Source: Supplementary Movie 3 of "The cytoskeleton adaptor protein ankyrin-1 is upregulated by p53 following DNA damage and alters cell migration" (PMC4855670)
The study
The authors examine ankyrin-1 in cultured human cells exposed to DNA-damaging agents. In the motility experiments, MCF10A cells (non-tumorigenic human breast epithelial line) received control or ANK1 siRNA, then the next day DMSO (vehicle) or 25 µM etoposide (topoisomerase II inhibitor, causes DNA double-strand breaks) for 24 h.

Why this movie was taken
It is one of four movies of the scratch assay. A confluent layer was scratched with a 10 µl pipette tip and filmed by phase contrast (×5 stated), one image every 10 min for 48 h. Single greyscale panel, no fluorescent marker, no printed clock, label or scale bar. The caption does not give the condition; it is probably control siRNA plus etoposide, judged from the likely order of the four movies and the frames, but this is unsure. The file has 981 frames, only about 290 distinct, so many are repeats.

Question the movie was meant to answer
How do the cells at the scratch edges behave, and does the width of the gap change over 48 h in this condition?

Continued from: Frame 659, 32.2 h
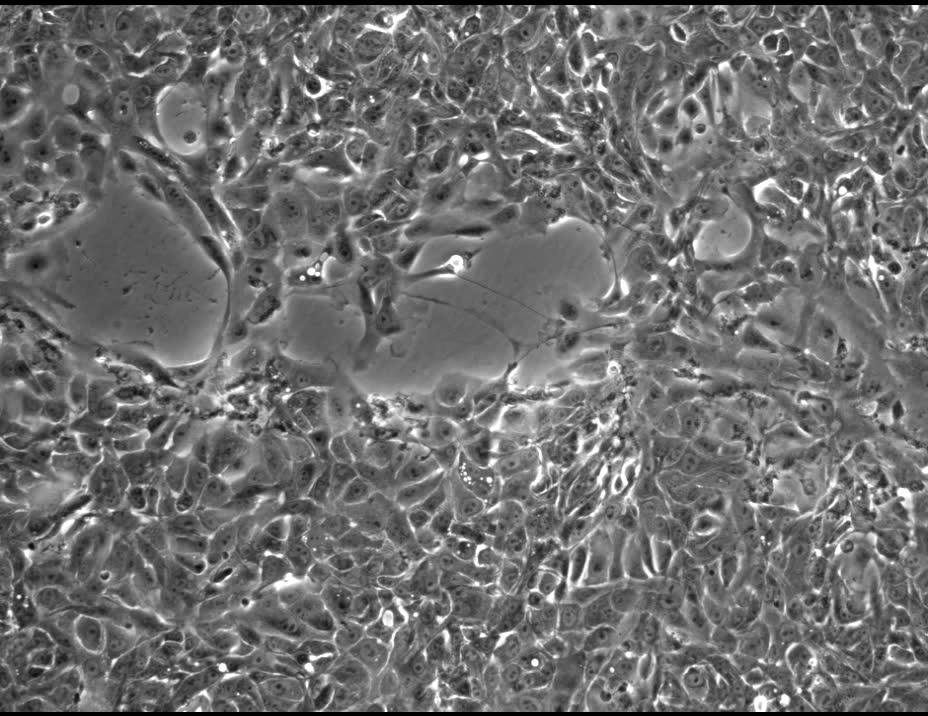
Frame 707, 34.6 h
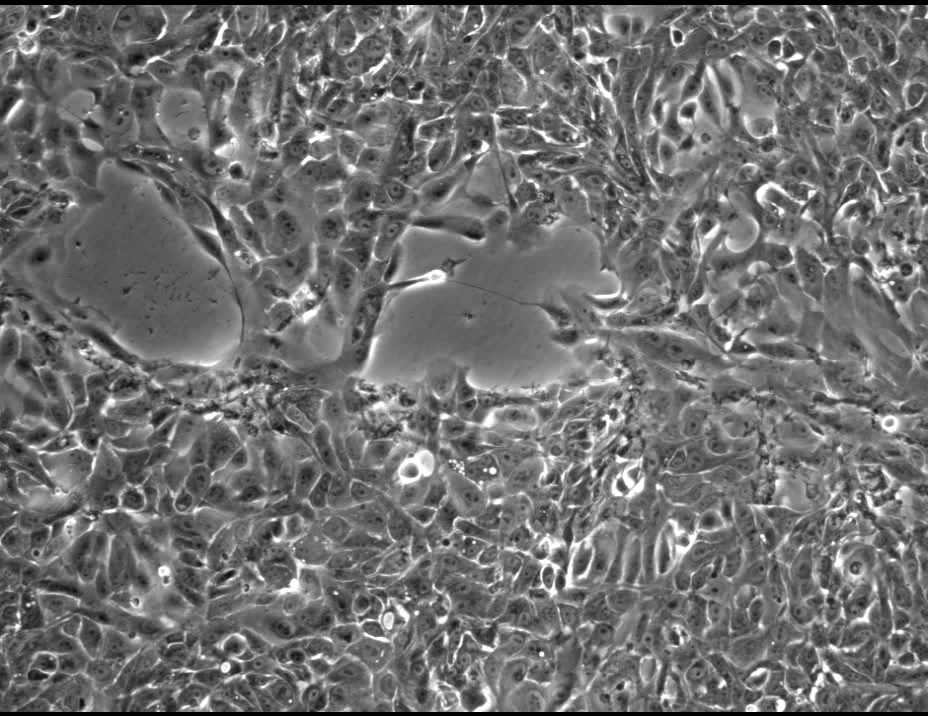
The third bridge becomes a firm cellular column, and the small pocket beside the neck is almost filled. Cell bodies descend and line up along the column, linking it to the lower front by about 33 to 33.8 h. Thin lamellae from the neck and bridge then spread over the enclosed ground. The column's straight free edge suggests it carries tension.

The first bridge largely fails. Its lower tether breaks up at about 33.0 to 33.4 h and leaves only fragments, and the large pocket extends sideways where nearby cells retract. One fine thread still runs from the spindle cell to the bright strand cell, which is now teardrop-shaped and pulled toward the column.

The arc pocket narrows from its far side as its cord-like rim bows outward, so it mostly drifts. The oval opening near the second bridge shrinks to about a third of its area as lamellae refill it, while the one near the arc stays about the same size, so the two are not closing together.

An upper-sheet cell rounds at 33.4 h and has flattened by 34.6 h, probably dividing; a bright paired body newly appears in the lower sheet, its fate unclear.

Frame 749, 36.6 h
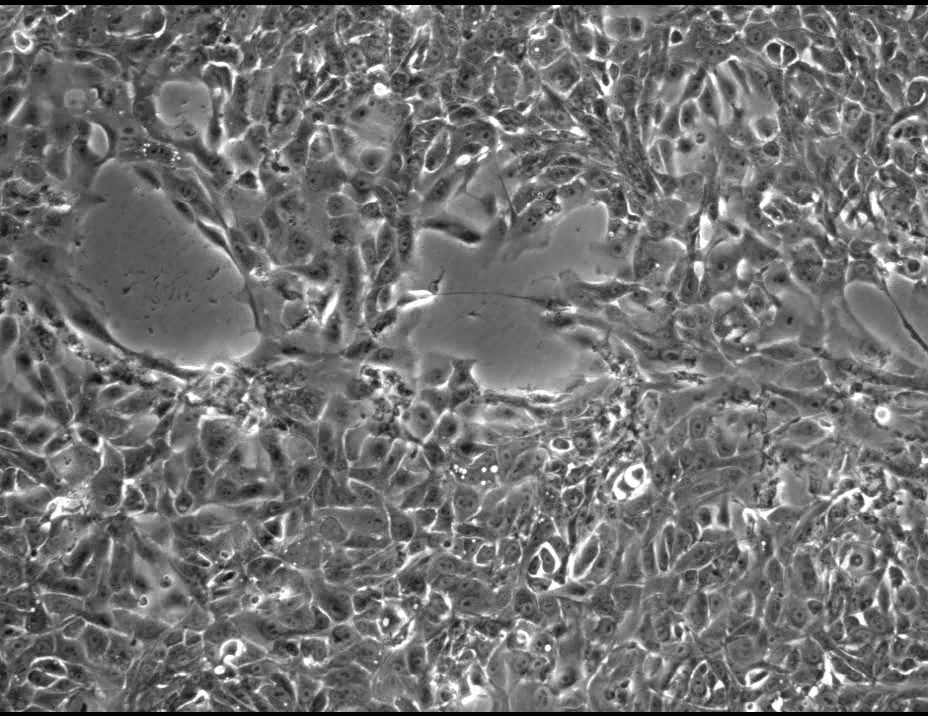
The third bridge now works as a source of cells. From about 34.9 h its straight free edge gives way to thin lamellae spreading into the large pocket, while cells fill what remained of the small pocket beside the neck by about 35.6 h. Cells opposite also push in as points, leaving the large pocket smaller and lobed, although one upper corner extends outward. The fine thread across it straightens as the strand cell is drawn toward the bridge, consistent with tension.

Beyond the second bridge, ground that had been covered reopens. From about 35.2 h a smooth oval opening widens there with one strand across it, probably because overstretched cells retract or separate. The arc pocket still mainly drifts, its rim bowing out as its far side advances.

The lower sheet's bright pair flattens by about 35.6 h, and a cell near the lower edge is round at 35.2 h, two-lobed at 35.4 h and flat by 36.0 h. Both are probably divisions, further evidence that any arrest is incomplete.

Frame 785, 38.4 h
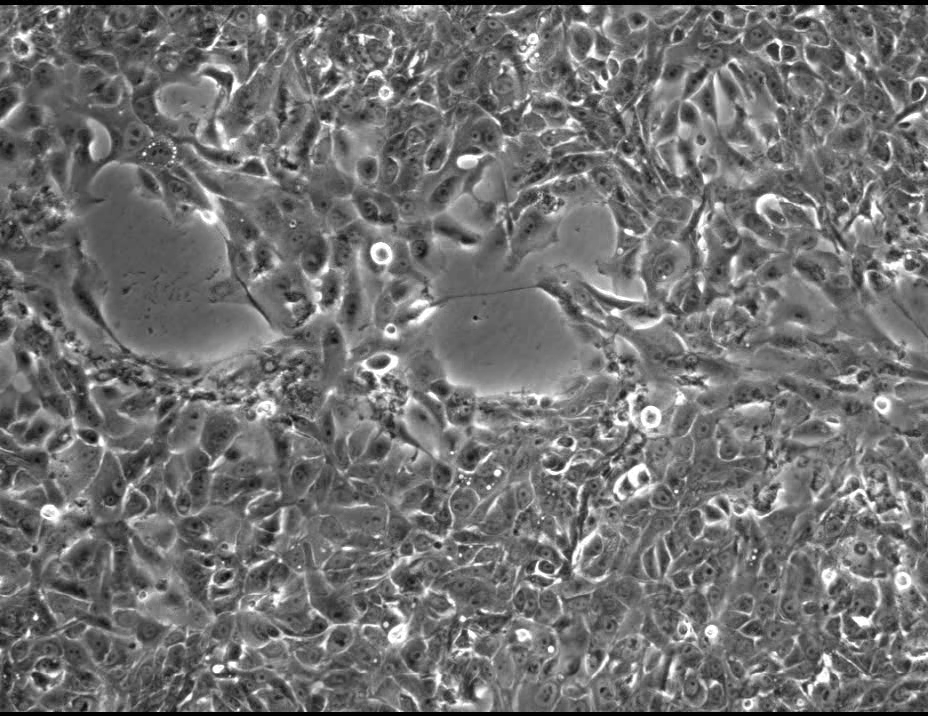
The cells round off the large central pocket and divide it. Lamellae from the upper margin spread down toward the fine thread, and by about 38 h the ground above it looks covered, leaving a smoother, rounded pocket below and a separate opening above and to the right. The thread probably serves as a tense edge or support for the lamella. The strand cell is drawn in to the third bridge's margin by about 37.2 h. Coverage is still uneven: the upper-right opening pushes outward, while lamellae refill much of the oval opening beyond the second bridge.

The arc pocket shrinks by roughly a seventh. From about 37.2 h its cord-like rim sends a thin process onto the residue, which fans out by about 38.1 h, so the rim is changing from bowing outward to protruding.

A cell in this rim rounds by 37.2 h, becomes two bodies at 37.8 h and flattens by 38.4 h. A cell on the central pocket's lower edge also rounds and appears paired by 37.8 h. Both probably divided, so cells in tense edges can still cycle. Another rounds within the third bridge by 37.8 h and remains round, its fate unclear.

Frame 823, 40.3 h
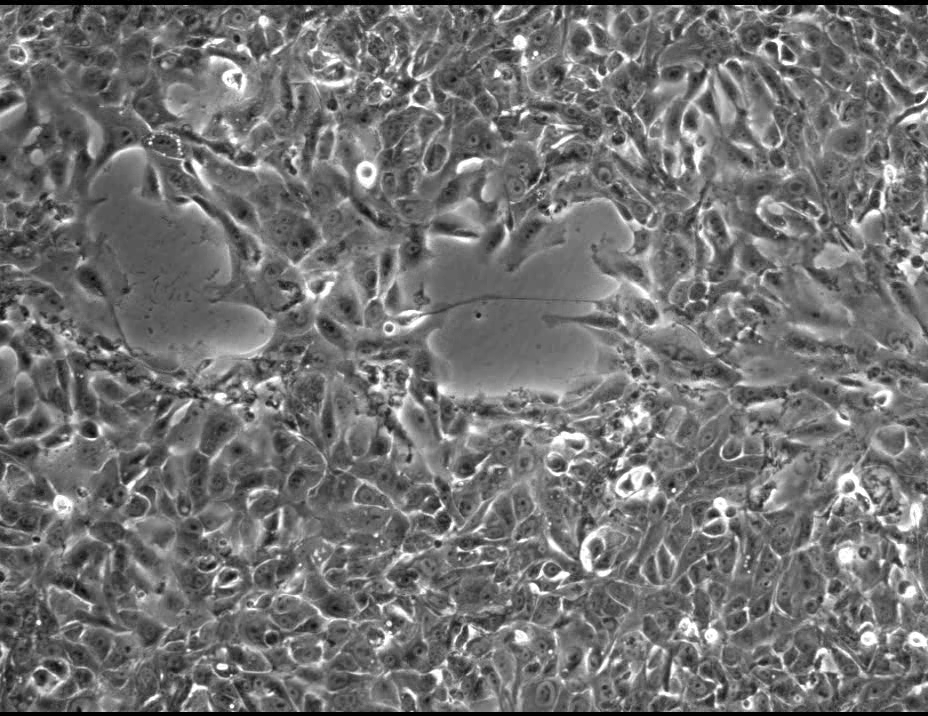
The central pocket reopens while the arc pocket's rim keeps advancing by crawling. From about 39.0 to 39.6 h, the thin lamella above the fine thread and the strip beside the upper-right opening withdraw, rejoining the two spaces into one larger, lobed gap. The thread survives, so I was too generous in seeing it as lasting support for spreading. Probably the lamella's weak adhesions gave way to contraction. A pointed process pushes in below the thread from the opposite side.

The process that the arc pocket's rim sent over the residue becomes branched and longest at about 39.0 to 39.3 h; it then shortens as a broader lamella fills in behind it by 40.3 h. Protrusion there is therefore unsteady but lasting, and the pocket shrinks modestly. The oval opening nearby also narrows.

The round third-bridge cell becomes two-lobed at 39.3 h and flattens by 39.6 h, probably dividing. Another near the bridge's lower end follows a similar course. A further cell rounds above them by 40.0 h.

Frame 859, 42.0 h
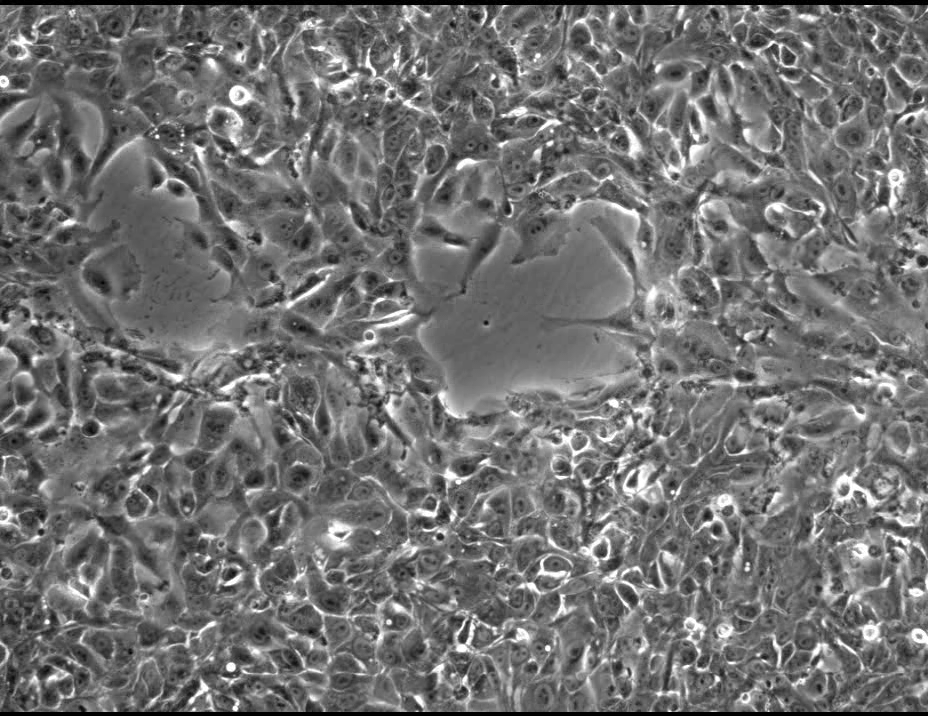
The two remaining pockets now diverge: the arc pocket closes by crawling, losing about a fifth of its area, while the central one widens under tension. Around the arc pocket, lamellae spread from the former cord-like rim and thinly cover the lower lobe by about 41.7 to 42.0 h, while a broad cell spreads in from the opposite side. The nearby oval opening also fills, although gaps widen in the sheet just beyond the arc, perhaps as cells there are pulled apart.

In the central pocket, the fine thread breaks between 40.8 and 41.1 h, leaving a kinked stub, as expected if it was taut. A spindle cell from the upper margin then reaches toward the stub and partitions off a small corner by 42.0 h. A ragged lamella also enters from above, but the lower corner and parts of the opposite side retreat, so the open space grows by about a seventh despite these advances.

The cell that rounded above the third bridge is two-lobed by 40.4 h and becomes two adjoining cells by 40.6 to 41.0 h, the clearest recent evidence of division.

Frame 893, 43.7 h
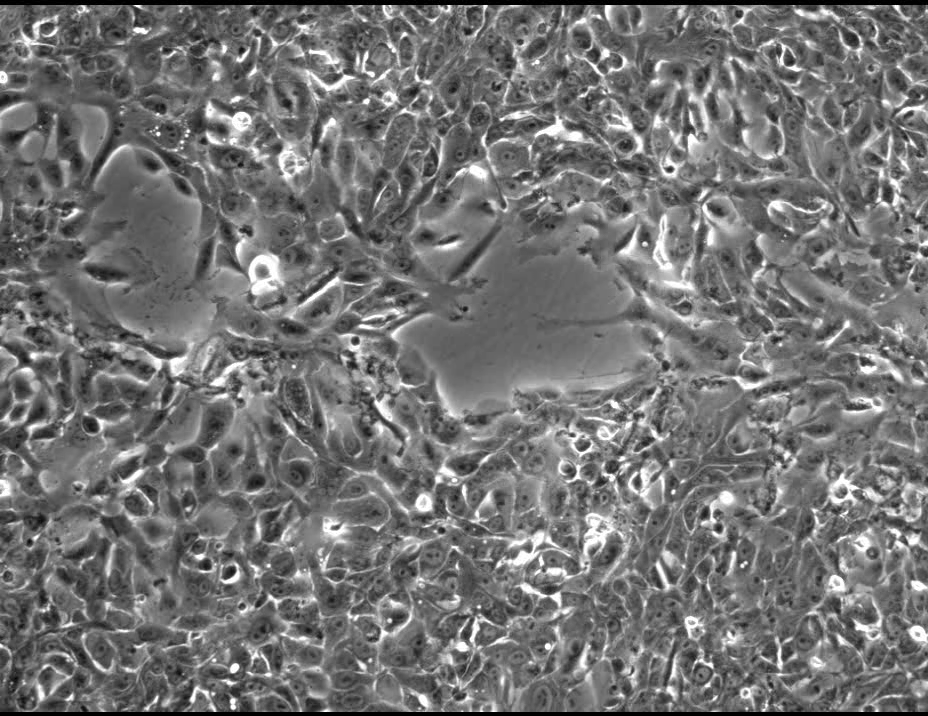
The cells invade the central pocket from two sides, while pulling on its other margins keeps it open. From about 42.3 to 42.9 h a branching lamella spreads from the third bridge's margin over the place where the broken thread left its stub, and it reaches the spindle cell's tip by 43.7 h, fencing off more of the upper corner. On the far side, cells and ragged lamellae fill the upper-right corner. The lower corner beside the third bridge retreats outward, probably under contraction, so the remaining space is reshaped more than closed.

The arc pocket also progresses unevenly. Lamellae narrow its lower lobe, but the former protrusions along its upper rim withdraw, leaving a smoother edge, and a rim cell is drawn into a point. Behind it, a neighbour contracts at 43.4 h and is bright and rounded by 43.7 h, exposing a small opening; it may be entering mitosis or detaching.

In the upper sheet, another cell becomes bright and irregularly lobed from 43.4 h, perhaps blebbing as it dies.

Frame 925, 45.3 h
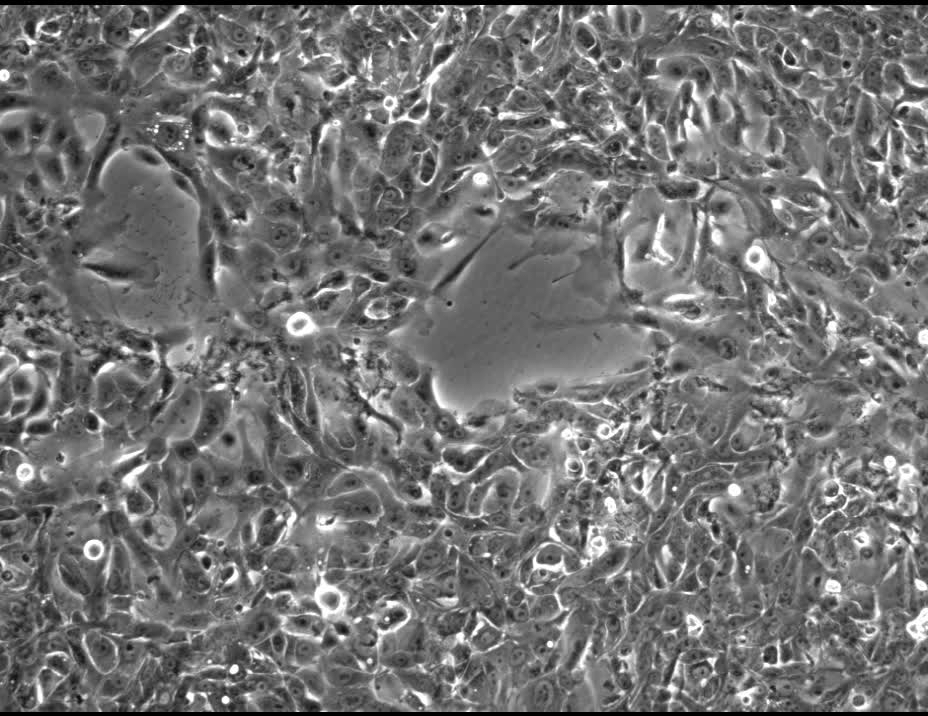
The cells keep crawling over the pocket floors, while several around them round up. The bright cell beside the arc pocket becomes two-lobed at 43.9 h and flattens by about 44.5 h, so it was probably dividing rather than detaching, and its neighbours refill most of the small opening it exposed. The lobed upper-sheet cell loses its brightness by about 44.2 h; respreading after mitosis would explain this, so my suggestion of death is weaker, although detachment remains possible.

At least four more cells are bright and round between 44.2 and 45.3 h, including one between the two pockets and others in the lower sheet. They have no visible daughters yet, so mitosis and death are both possible.

In the central pocket, a ragged lamella spreads from the upper-right margin, and thin lamellae blur the formerly sharp edge beside the third bridge. An oval space widens in the sheet just beyond the upper-right margin, probably where cells pull apart. The arc pocket narrows modestly, and gaps in the sheet beyond it shrink. Neither pocket closes.

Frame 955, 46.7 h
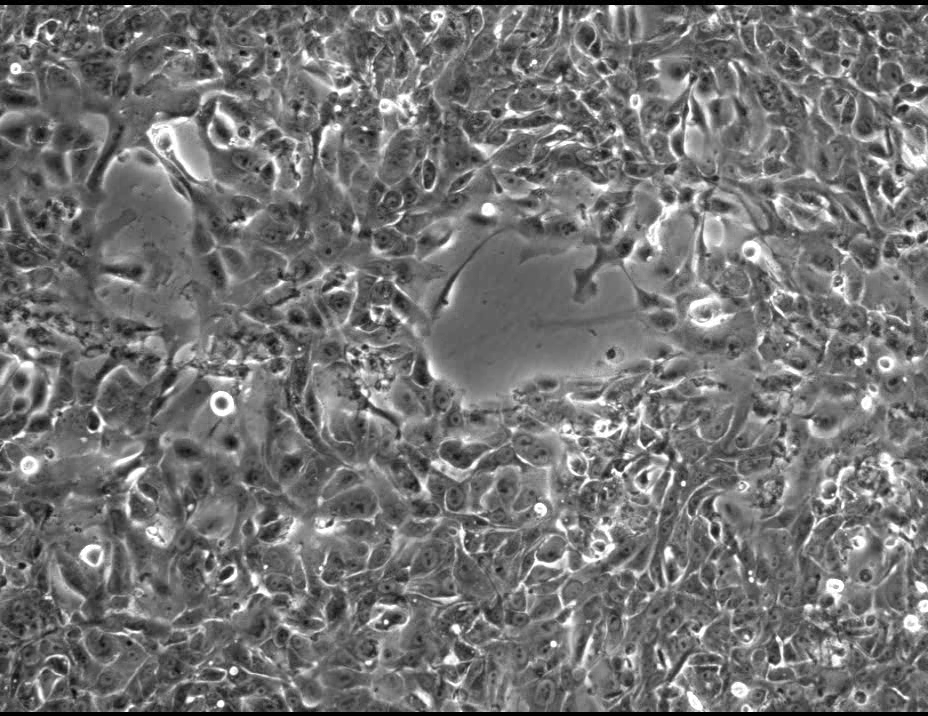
The cells keep closing both pockets by crawling, but the stretched sheet still tears elsewhere. Lamellae creep farther over the arc pocket's floor. Just behind its taut rim, slits appear by 46.0 h and widen slowly, then open abruptly into a large hole by 46.7 h, as expected if neighbours under tension lose their attachments. In the central pocket, cells beside the third bridge refill the lower corner that had retreated. The ragged upper-right lamella withdraws from about 45.7 h, leaving a dark, branched process hanging into open space between concave edges, so its spread was not lasting.

The round cell between the pockets becomes two at 45.5 h and flattens as two adjoining cells by 46.0 h, a clear division. One in the lower sheet flattens over a similar time, probably also dividing. Another there draws in from 46.0 h and is fully round by 46.7 h, consistent with mitotic entry. Any arrest therefore remains incomplete, and both pockets are still open.

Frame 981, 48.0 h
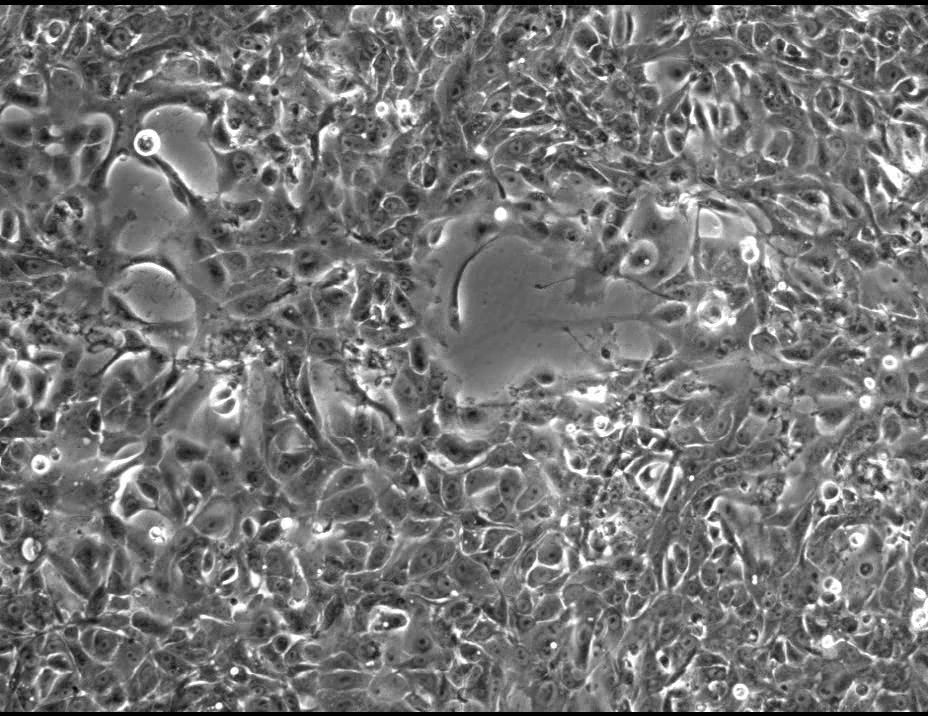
At the end of the movie, the sheets have covered most of the wound, but tension and crawling are still in conflict. In the arc pocket, a spindle cell on the floor and lamellae from both sides join into a thin cellular bridge by about 47.4 to 47.6 h, leaving a smooth, rounded opening below it. Behind the rim, the newly torn hole widens and rounds off. The cell at its corner rounds up by 46.9 h and stays round on the stretched rim, so mitosis or detachment may have helped enlarge the hole; its fate is unresolved.

The central pocket shrinks modestly as lamellae spread from the third bridge and around the branched process, while fine processes extend from the lower margin.

A lower-sheet cell still round at 47.6 h indents at 47.8 h and forms two bodies by 48.0 h, a probable division. If etoposide was given, the cells kept crawling and occasionally dividing, yet closure remains incomplete at 48 h.

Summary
MCF10A cells close a scratch as coupled sheets: edge cells extend lamellae, grip the dish and probably pull followers through intact junctions, while contractile tension can help or oppose them. At 0 h both margins were packed and the strip between them lacked intact cells. Crawling was clear by 3 to 6 h, the upper sheet sending out fingers and the lower moving more broadly over residue. Single leaders and then a large cluster reached the opposite side at about 14 and 16 h, turning one gap into pockets (20.5 h). The second bridge became a broad connection, and flat cells covered nearly all the ground beyond it by about 30 h. The first thinned and largely failed by 33 h, as a third formed from 30 to 34 h. Lamellae sealed a neck at about 29 h, isolating the arc pocket. Thereafter cells filled pockets from several sides, but withdrawals reopened ground at 24, 29 and 39 to 42 h, and the sheet tore at 46.7 h. Scattered divisions were visible from about 16 h, while a few cells rounded for hours without daughters and probably died. At 48 h, openings remained.

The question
The edge cells migrate collectively but unevenly: leaders change, protrusions often retract, and bridges do most of the joining. Cell-free ground falls from about two fifths of the field at 0 h to about a tenth at 20.6 h and about a twentieth at 48 h; most of the closure thus comes in the first 20 h. It does not close fully, and some late openings are tears in the sheet, so they are not all unhealed wound. The movie answers the behaviour and width question clearly for one field. Beside the other three movies of the assay it is intermediate: two gaps close completely by about 15 and 20 h, while the fourth keeps roughly 70% of its open area at 48 h. If the movies follow the likely order, etoposide slows closure and losing ankyrin-1 as well nearly stops it. The conditions are inferred, however, and there is one movie each.

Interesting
First, covered ground reopened and holes tore behind the fronts, notably at 46.7 h. Contraction may exceed adhesion or junction strength. I am confident of the reopening, but only moderately of this cause. Traction-force imaging, laser cuts and mild myosin inhibition, with E-cadherin labelling, would test it.

Second, cells rounded and became pairs, clearly at 15.7 to 16.3 h and 45.5 to 46.0 h, and newly bright, rounded bodies became far more frequent, from about 6 in the first 6 h to about 70 in the last. The other three movies rise less, to between about 13 and 32. Mitosis, death or both could explain this. If etoposide was given, as the slow closure suggests, some cells escaped or recovered from arrest and others probably died. Division is fairly certain, escape is not. Confirming the condition, then live imaging of a cell-cycle reporter, 53BP1 foci, p21 and a caspase reporter would separate these.

Third, the lower sheet advanced broadly over residue, while the upper sheet made fingers and taut arcs on cleaner ground. Leftover matrix may aid adhesion and spreading. This is speculative, because the two margins also differed in damage. Staining the residue for laminin and fibronectin, and scratching over patterned matrix or barrier-made gaps, would test it.

